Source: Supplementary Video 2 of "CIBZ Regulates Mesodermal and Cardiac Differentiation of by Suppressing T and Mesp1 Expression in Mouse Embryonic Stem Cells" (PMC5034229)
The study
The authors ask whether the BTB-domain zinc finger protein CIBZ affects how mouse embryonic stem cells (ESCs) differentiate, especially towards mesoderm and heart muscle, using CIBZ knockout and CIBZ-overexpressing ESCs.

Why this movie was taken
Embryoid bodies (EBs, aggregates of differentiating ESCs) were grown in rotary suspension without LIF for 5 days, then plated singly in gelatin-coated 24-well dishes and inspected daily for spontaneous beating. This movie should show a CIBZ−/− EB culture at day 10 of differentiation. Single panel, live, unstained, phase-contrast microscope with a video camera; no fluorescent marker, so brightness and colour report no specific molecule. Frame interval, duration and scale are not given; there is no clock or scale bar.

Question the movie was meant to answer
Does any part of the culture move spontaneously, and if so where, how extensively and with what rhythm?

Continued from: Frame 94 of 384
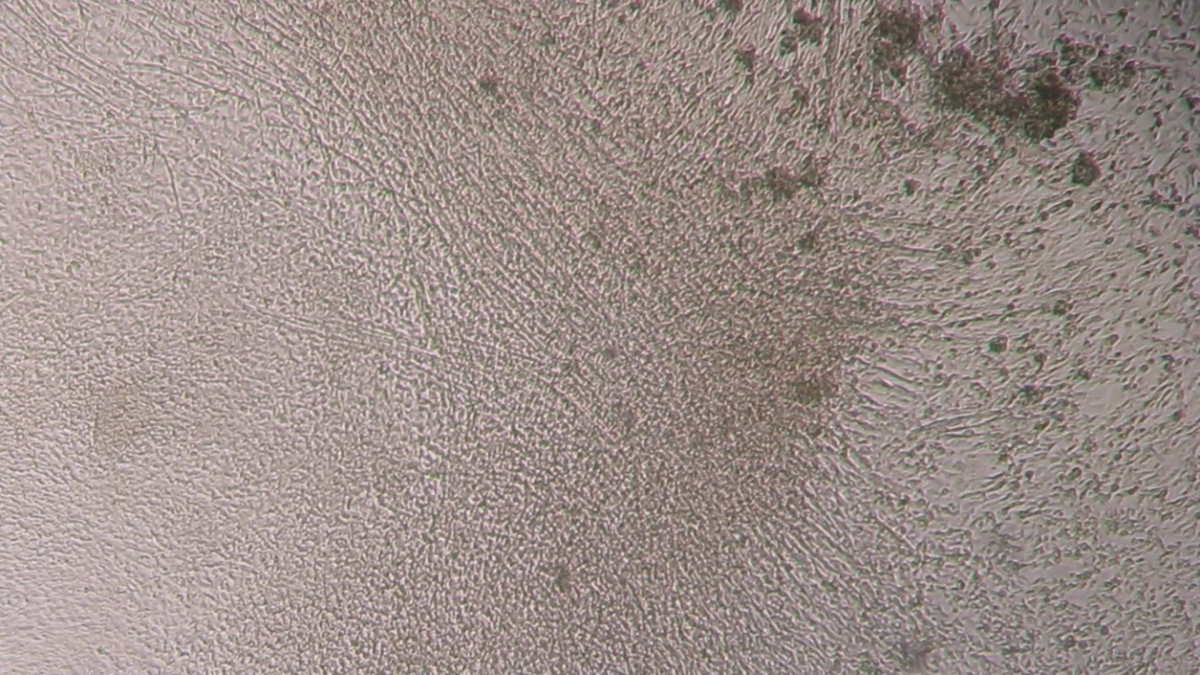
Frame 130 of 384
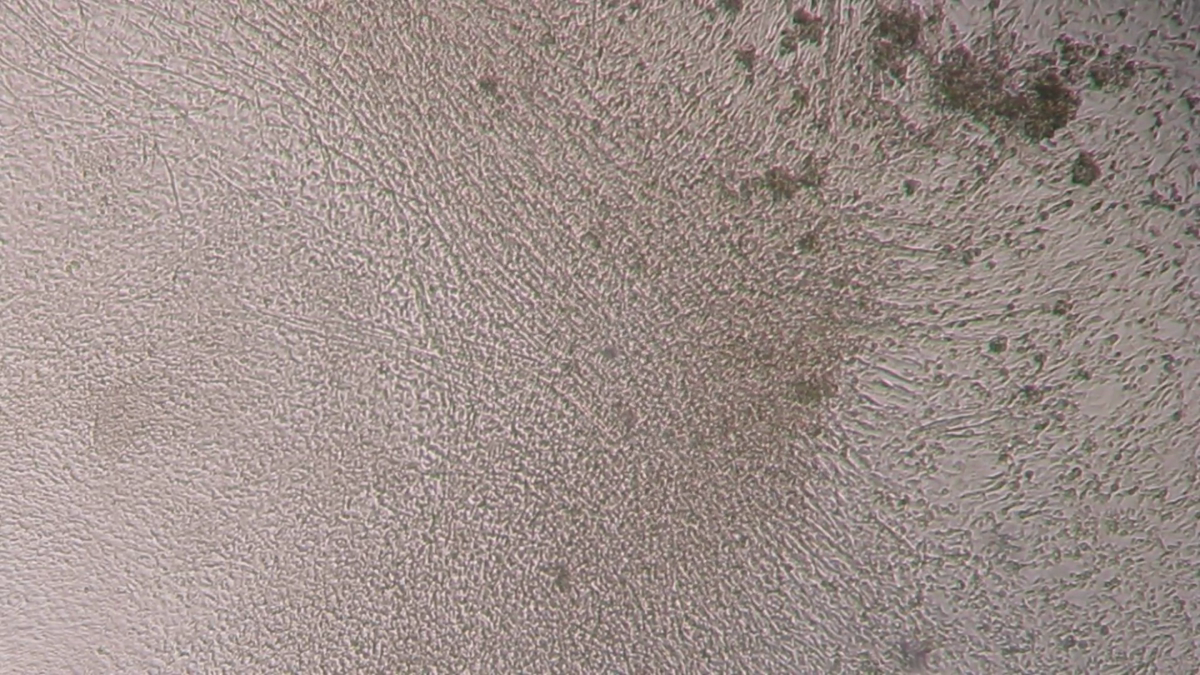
The tissue beats four more times, with peaks near frames 97, 106, 116 and 125, and lies at rest at frame 130. The beats are 9 to 10 frames apart, averaging about 9.5, slightly longer than the 9.2 or so seen earlier. The size of the core's excursion is unchanged.

Each contraction again draws the core toward the aligned band and stretches the strip of tissue at its outgrowth-facing margin, where the fanned bundles attach. Those bundles therefore behave as a passive, elastic attachment for the muscle: they are pulled out when it shortens and probably help pull it back. The unchanged excursion suggests that calcium release and sarcomere force stay steady from beat to beat. The slightly longer pause could reflect slower pacemaker drift, but the difference is less than half a frame per beat and needs a longer record.

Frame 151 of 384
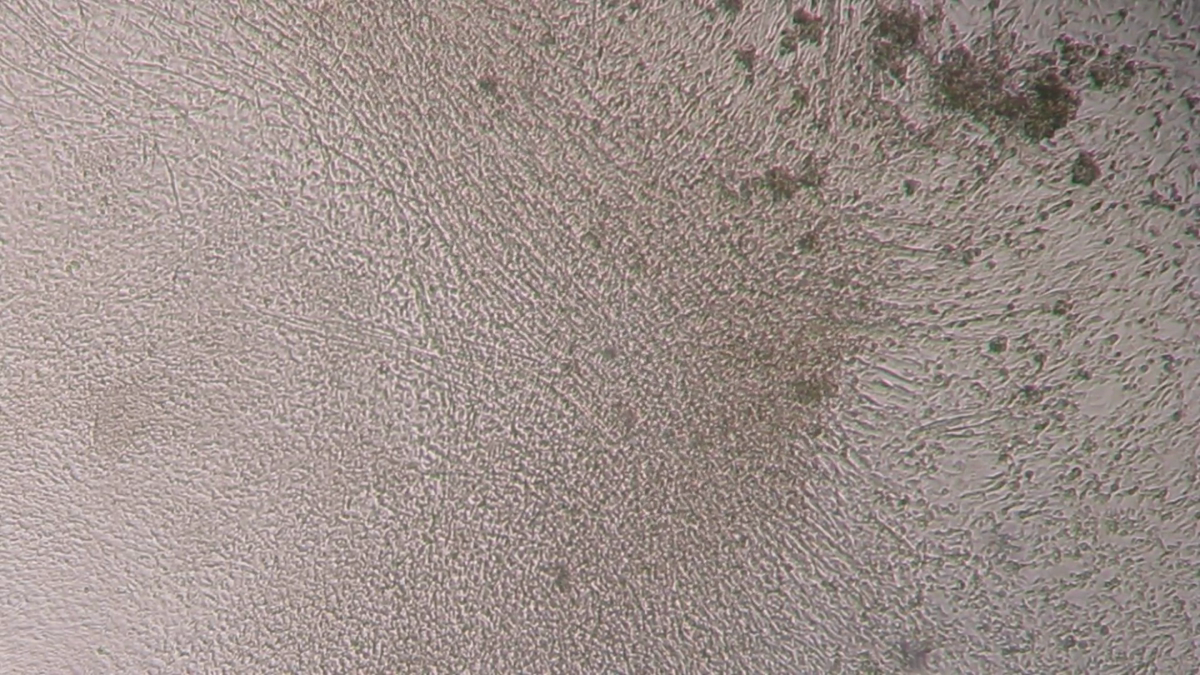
Beating continues with two contractions, peaking near frames 135 and 145, and the tissue is at rest at frame 151. The interval between beats is now nearly 10 frames. In each beat the core shifts first, its outgrowth-facing margin about half a frame later, and the roots of the fanned bundles one to two frames later still.

That graded delay could be the mechanical pull working its way through soft, viscous tissue, or an electrical wave reaching contractile cells later at the margin. The mechanical reading is more likely at the bundles, because their movement shrinks with distance as well as arriving late, as a passive attachment would. The far end of the aligned band shows no such delay, so it is probably contracting by itself in step with the core. The gradually longer pauses suggest that pacing is slowing a little.

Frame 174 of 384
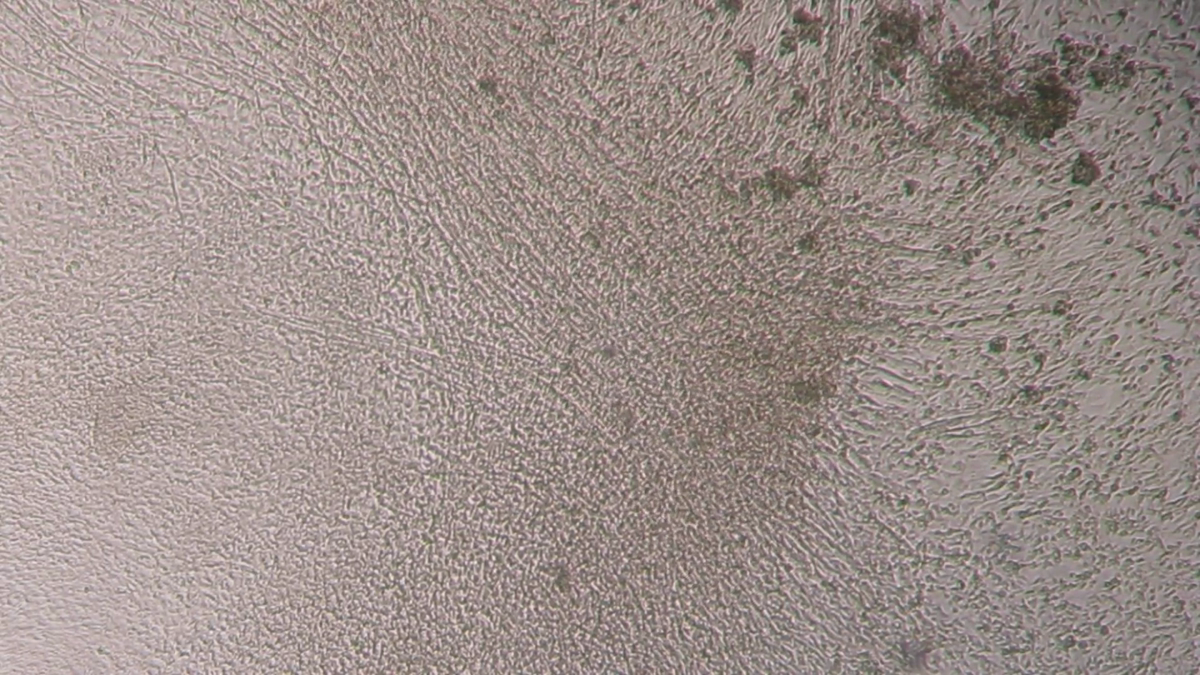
The tissue beats three more times, peaking near frames 154, 164 and 174, so frame 174 itself shows the core contracted. Its small dark cells are displaced toward the aligned band, at close to the largest excursion of the beat; they have not kept the position they held at frame 151.

The beats are about 10 frames apart and still regular. Every one involves both the core and the far end of the band, with no dropped or uncoupled beat, so the connection between them is dependable. In cardiomyocytes generally, conduction this reliable needs enough connexin-based gap junctions and excitable cells along the path, though neither can be seen here. Unstained tissue also cannot show sarcomeres; their presence is inferred from the fast, repeated shortening. These CIBZ−/− cells have therefore gone well beyond becoming mesoderm, to an excitable and contractile state.

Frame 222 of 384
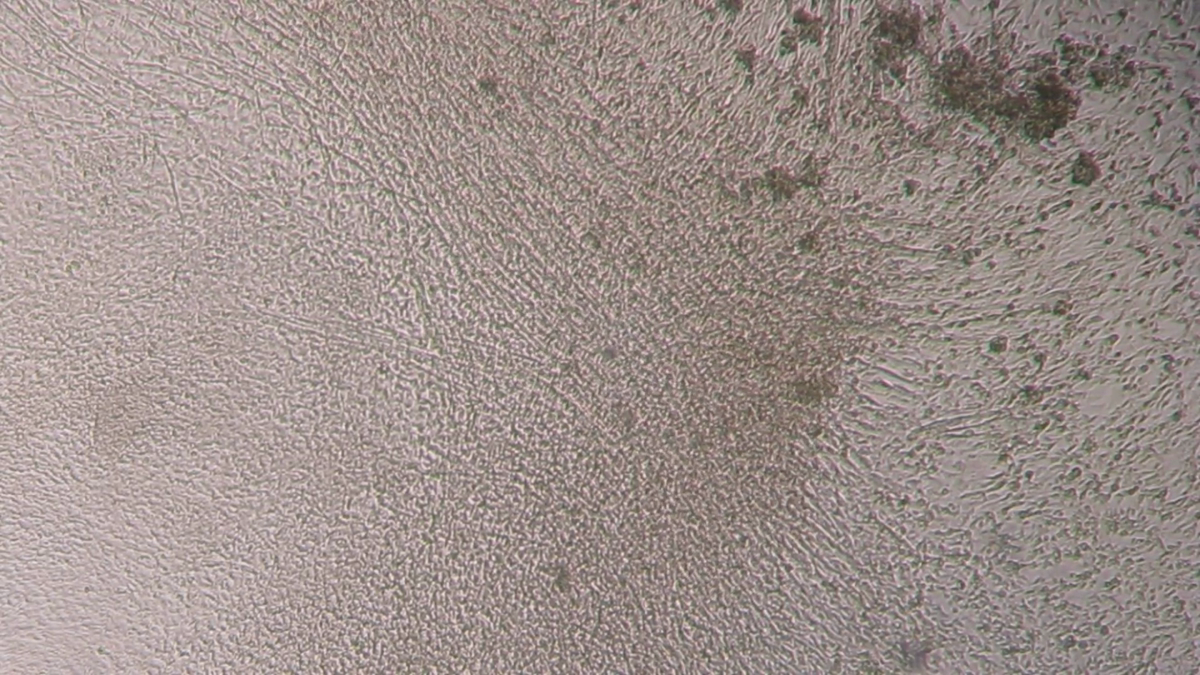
Regular beating continues, with four contractions peaking near frames 184, 194, 204 and 214, and the tissue is at rest at frame 222. The beats start 10 to 11 frames apart; the last gap, nearly 11 frames, is the longest since the first pair of beats. The excursion of the core is unchanged, and the aligned band's far end keeps step.

A slower rhythm with unchanged excursion suggests a change in pacing rather than in muscle strength. The time between beats is set largely by how quickly the pacemaker membrane drifts to threshold, so cooling away from the incubator is one plausible cause: in human stem-cell-derived cardiomyocytes, beating slows as temperature falls (PMC10098744). Temperature here is not stated, and uneven frame timing in the recording could give the same small drift.

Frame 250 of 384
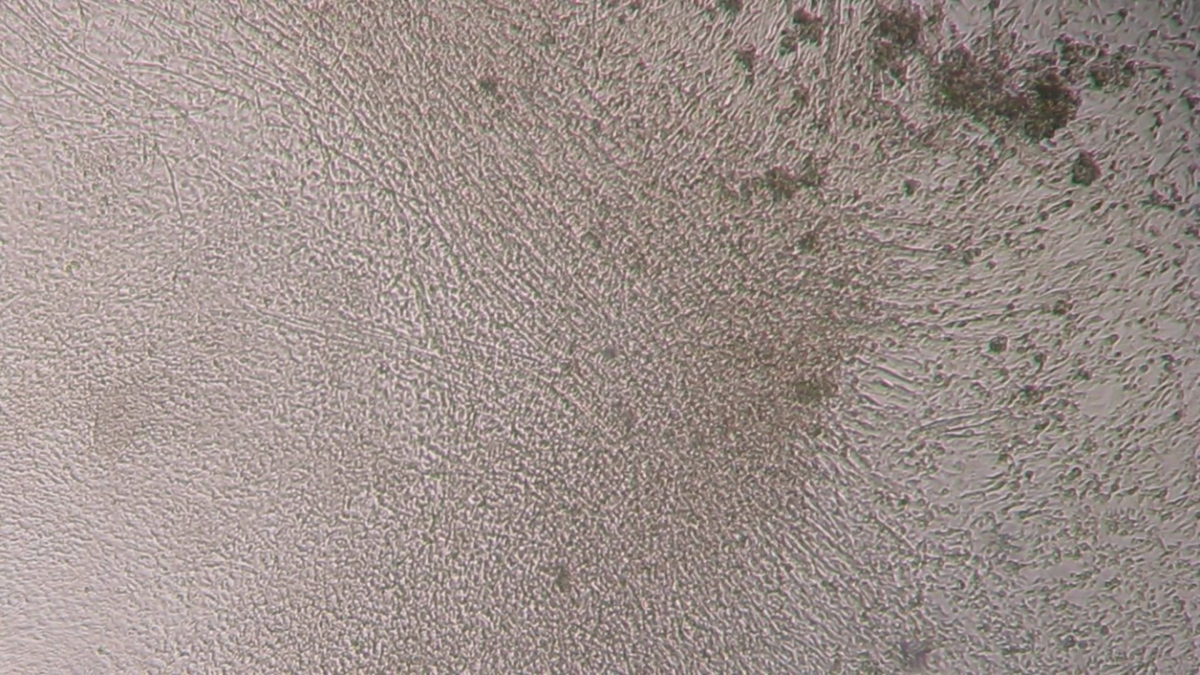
The tissue makes three contractions, peaking near frames 225, 235 and 245, and is at rest at frame 250. Beats are about 10 frames apart, compared with about 9.2 for those between frames 23 and 78, so the rhythm has slowed by nearly a tenth while staying regular. The core's excursion is still the same size.

At 25 to 30 frames per second, ten frames would mean two and a half to three beats per second. Ventricular-like cells from mouse ESCs have been recorded at about 1.3 to 1.7 per second (PMC6042741), so this tissue would be fast, unless the camera ran more slowly than assumed. A fast rhythm could come from immature or nodal-like pacemaker cells, but movement alone cannot identify the cell type. What is secure is the steady repetition and the shared timing of the core and band.

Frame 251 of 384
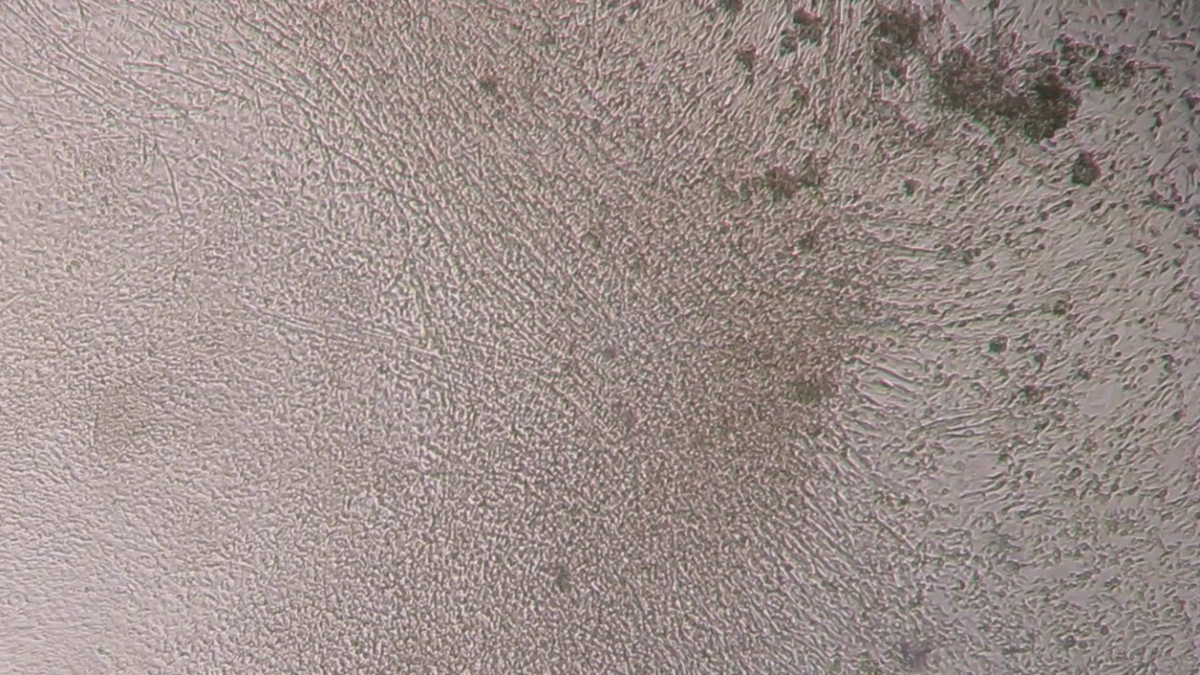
The tissue rests between beats across this single frame step. The core and the aligned band hold the position they reach after each relaxation, about six frames after the last contraction's peak. In the outgrowth, the elongated cells and the gaps between them keep their outlines, as they have done through every beat. The cell borders look sharper everywhere at once without any displacement, which fits a refresh of the video compression rather than cells changing shape.

In beating cardiomyocytes this is the part of the cycle when cytosolic calcium is low, sarcomeres are relaxed and the pacemaker membrane is drifting toward its next threshold. The stillness is therefore part of the rhythm and says nothing against it. The outgrowth's stillness is different: it probably reflects cells that do not contract and lie too far from the muscle to be pulled.

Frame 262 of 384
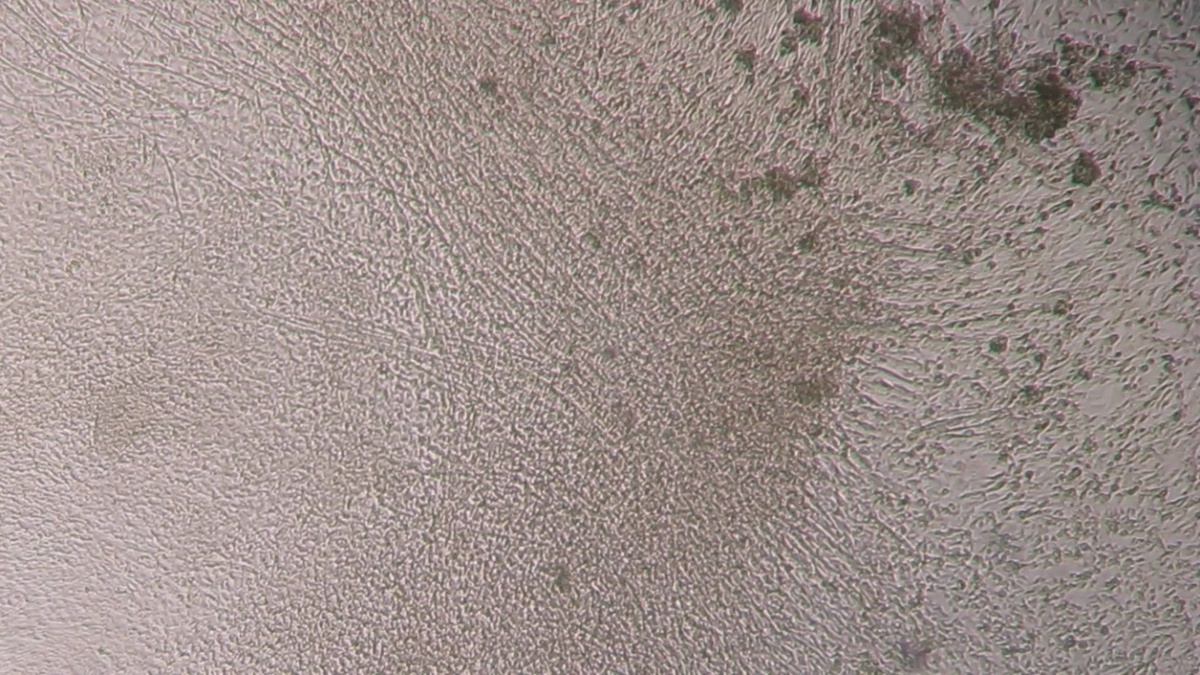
The tissue makes one beat, starting near frame 254 with its peak at about 255, and has returned to rest by frame 262. The core swings toward the aligned band and back, and the far end of the band moves with it. The margin facing the outgrowth is pulled about a frame later and is released more slowly.

The beat begins about 10 frames after the previous one, so the rhythm holds. The quick shortening and slower release repeat the pattern of the earlier beats, as expected if each action potential triggers a similar calcium transient. The margin's slow release fits soft tissue that is stretched by the muscle and recoils only as tension falls. The outgrowth cells beyond it stay still.

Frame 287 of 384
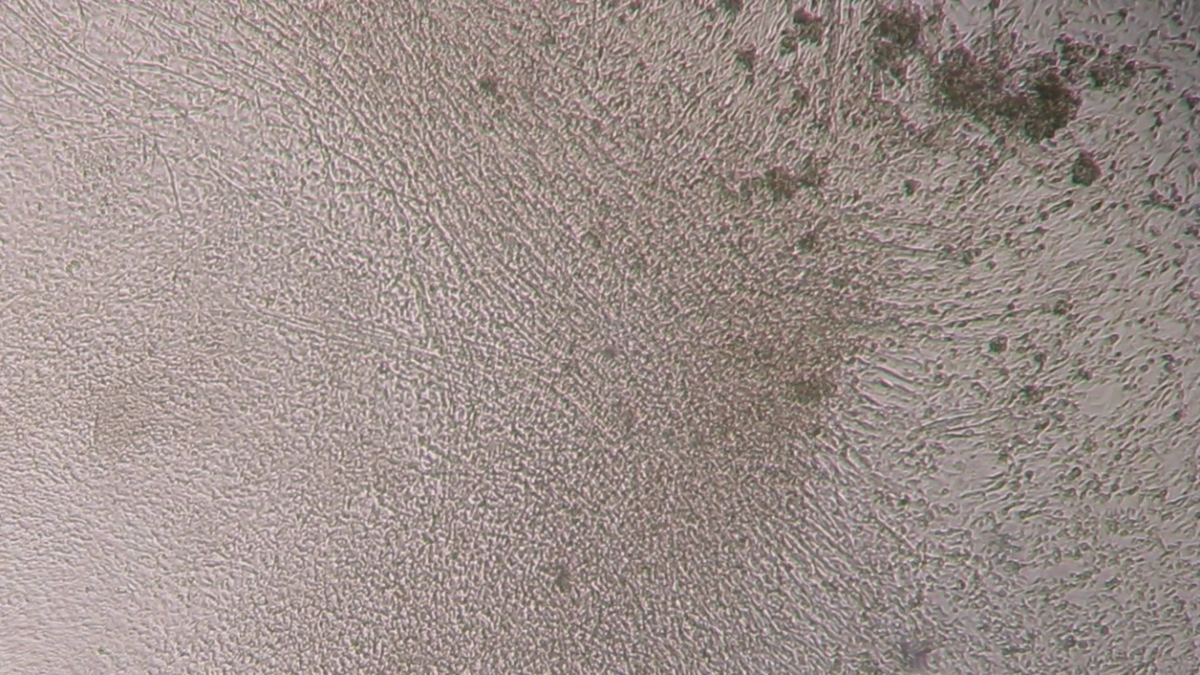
The tissue beats three more times, peaking near frames 265, 274 and 284, and at frame 287 the core is still relaxing. The beats start about 10 frames apart, and the core and the far end of the aligned band contract in step. From about frame 262 most images are held for two frames, so timing within a beat is now known only to about two frames, although the beats themselves remain clear.

The rhythm has settled at this spacing, with little sign of the earlier slowing continuing. Steady pacing together with a stable excursion indicates that the muscle is neither tiring nor losing its coupling over the recording. Day 10 is evidently late enough for these CIBZ−/− cells to have built a working, self-paced muscle network, so complete failure of cardiac differentiation in this culture is excluded if the twitching cells are cardiomyocytes.

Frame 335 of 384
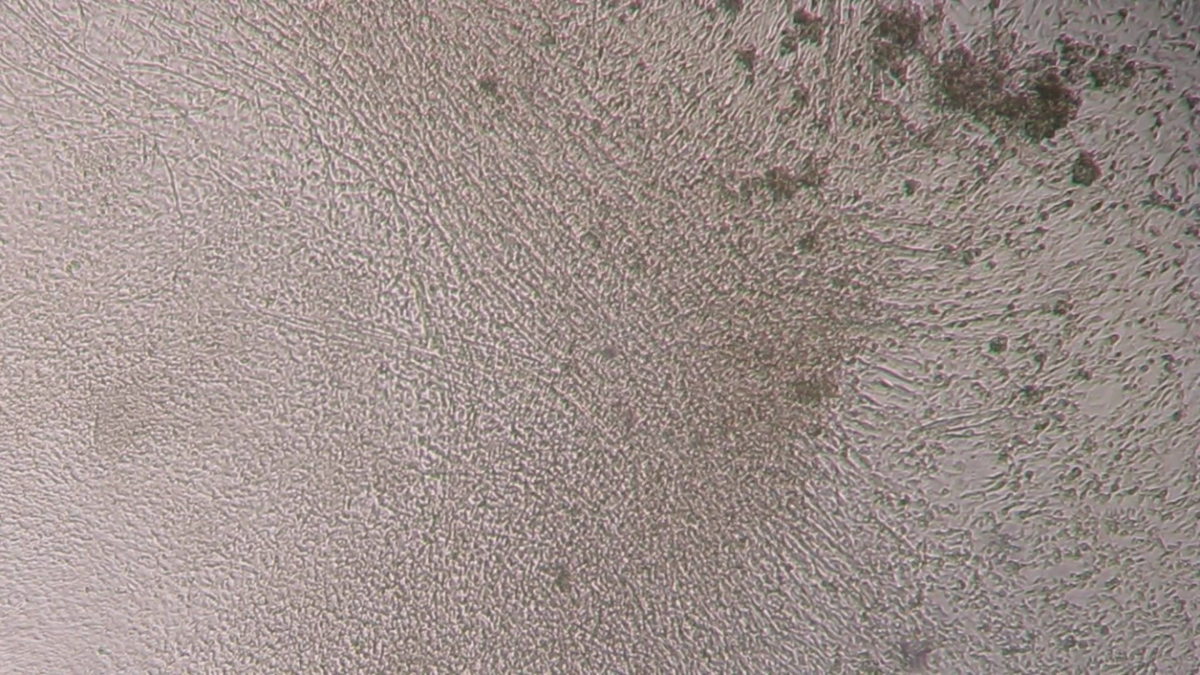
The tissue beats five times, with contractions beginning near frames 294, 304, 314, 324 and 334, so frame 335 catches the core contracting. Spacing stays very close to 10 frames, and no beat is skipped. The core, its margin and the far end of the aligned band all move in every beat, while the outgrowth and most of the packed sheet remain still.

The moving territory has not grown or shrunk, which is expected over seconds: the number of muscle cells and their connections changes over hours to days. The regular timing suggests one dominant pacemaker, or many cells locked together. In clusters of stem-cell-derived and mouse heart cells, coupled groups adopt a common interval that need not be that of their fastest member (PMC8178324). The movie cannot show where the pacemaker lies, because core and band start within about a frame of one another.

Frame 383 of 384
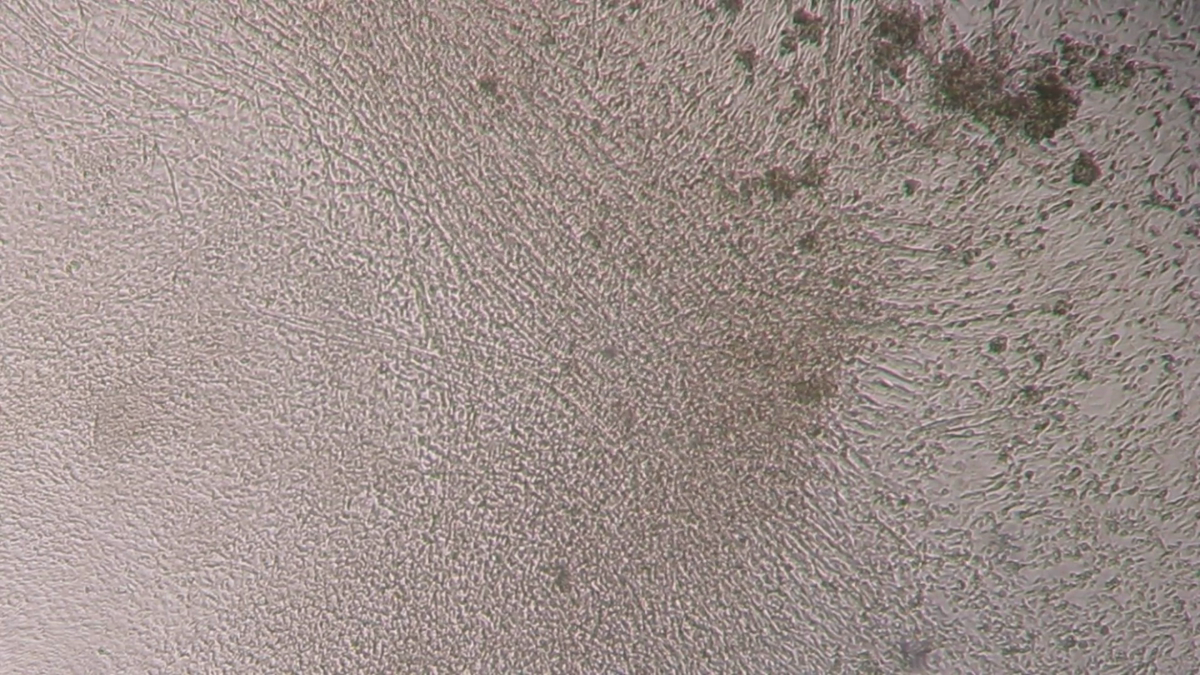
The culture is still beating as the movie nears its end. After the previous contraction relaxes, four more begin near frames 345, 355, 365 and 376, about 10 frames apart apart from one gap of nearly 12, which the repeated images could account for. The core then shifts toward the band again at frames 382 and 383, only about six frames after the last beat began and with a smaller excursion. This might be an early, partial beat, but the held or misordered images of the video's last moments could also produce it.

The record so far shows 38 full contractions of the same tissue, each driven spontaneously. The CIBZ−/− cells in this culture have therefore formed working contractile tissue, most probably heart muscle. How their beating compares with that of wild-type cells in onset, extent and rate needs counts across many embryoid bodies, with sarcomere and lineage markers to identify the moving cells.

